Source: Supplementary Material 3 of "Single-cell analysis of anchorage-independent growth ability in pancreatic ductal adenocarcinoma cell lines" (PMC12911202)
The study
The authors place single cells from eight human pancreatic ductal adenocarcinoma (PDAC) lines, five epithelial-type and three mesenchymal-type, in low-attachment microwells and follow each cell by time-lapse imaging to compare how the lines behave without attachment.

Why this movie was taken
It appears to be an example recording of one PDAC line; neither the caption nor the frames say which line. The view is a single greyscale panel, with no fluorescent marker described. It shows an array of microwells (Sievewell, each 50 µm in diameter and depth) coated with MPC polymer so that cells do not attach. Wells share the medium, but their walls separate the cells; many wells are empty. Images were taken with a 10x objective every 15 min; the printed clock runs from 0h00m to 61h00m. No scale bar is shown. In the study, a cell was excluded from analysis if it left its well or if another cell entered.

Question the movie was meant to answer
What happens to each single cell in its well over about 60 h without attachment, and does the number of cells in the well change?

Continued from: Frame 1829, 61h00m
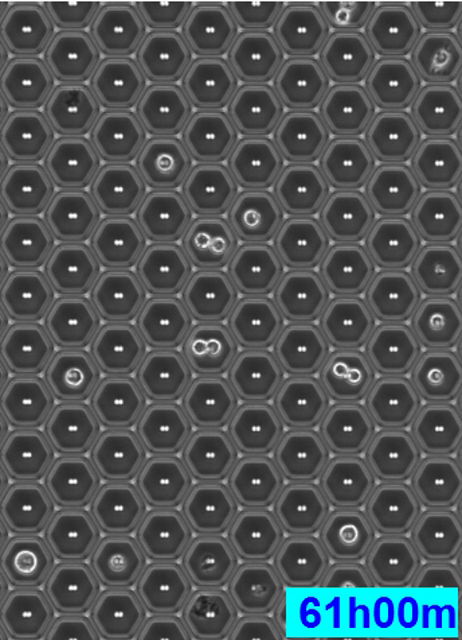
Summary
Attachment normally supports survival, G1 progression and abscission, the final cut between daughters, through integrin–FAK/Src signalling. In PDAC, oncogenic KRAS may partly replace it; this movie shows outcomes, not signalling. On the non-adhesive coating the cells stayed rounded and never spread, although shifting outlines in some suggest cortical activity. Cells near the walls settled inward by 7h30m.

One cell divided between 9h30m and 10h00m, and the central cell between 19h15m and 19h45m. The upper-right cell also furrowed at 10h00m, but its lobes merged again by 11h00m. The array then went without a clear division until two more singles divided: the one at the top edge between 53h45m and 54h15m, and the one below the central pair between 56h30m and 56h45m. The upper-right cell lost its refractile rim by 55h30m and became a ragged mass, so it probably died. Most other cells stayed single and intact. The sister pairs tumbled, probably passively, but stayed joined; the two older pairs had not redivided nearly 51 h and 41 h after appearing.

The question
The movie answers this largely. Of 13 clearly visible starting cells, four became two, one furrowed without lasting division and later apparently died, and eight remained single to 61h00m. Cell number therefore can rise without attachment, but only from one to two here; no well clearly reached three. The divisions show at 9h45m–10h00m, 19h30m–19h45m, 54h00m–54h15m and 56h45m. The frames at 0h00m, 25h15m, 43h15m and 61h00m show the overall change, and 55h30m onward the death. I saw no cell clearly cross between wells. Viability is judged from outline alone, the top-edge well is cut off, another cell is mostly hidden by the clock and the line is unnamed, so quiescent, slow-cycling and dying singles cannot be separated, nor lines compared.

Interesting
Sister cells stay joined by a narrow neck for up to about 51 h, despite repeated turning. The persistence is clear; the cause is not. Detached fibroblasts stay bi-lobed because abscission stalls, whereas Ras-transformed ones appear to finish it but often stay in contact, unable to crawl apart (PMC6702736). E-cadherin, septin and midbody labelling, a cytoplasmic photobleaching test, and re-plating on fibronectin would separate these.

Division comes both early and very late, yet no daughter redivides. One late divider widened by roughly a tenth to a fifth before dividing after 56 h, which suggests that some cells grow and pass G1 in suspension, while the oldest daughters hardly grew and may pause there. I am fairly confident of the timing, but not of arrest. A FUCCI reporter, longer imaging and attached controls from the same line would test it.

The upper-right cell was two-lobed from 10h00m to about 10h45m, merged by 11h00m, and apparently ruptured from 55h30m. Its later rim was at least as wide as before furrowing, which favours failed cytokinesis and a binucleate cell over two stacked daughters. A link between that and its death is speculative, as this is one cell. Histone and membrane labels with a caspase reporter would show whether it was binucleate and how it died.

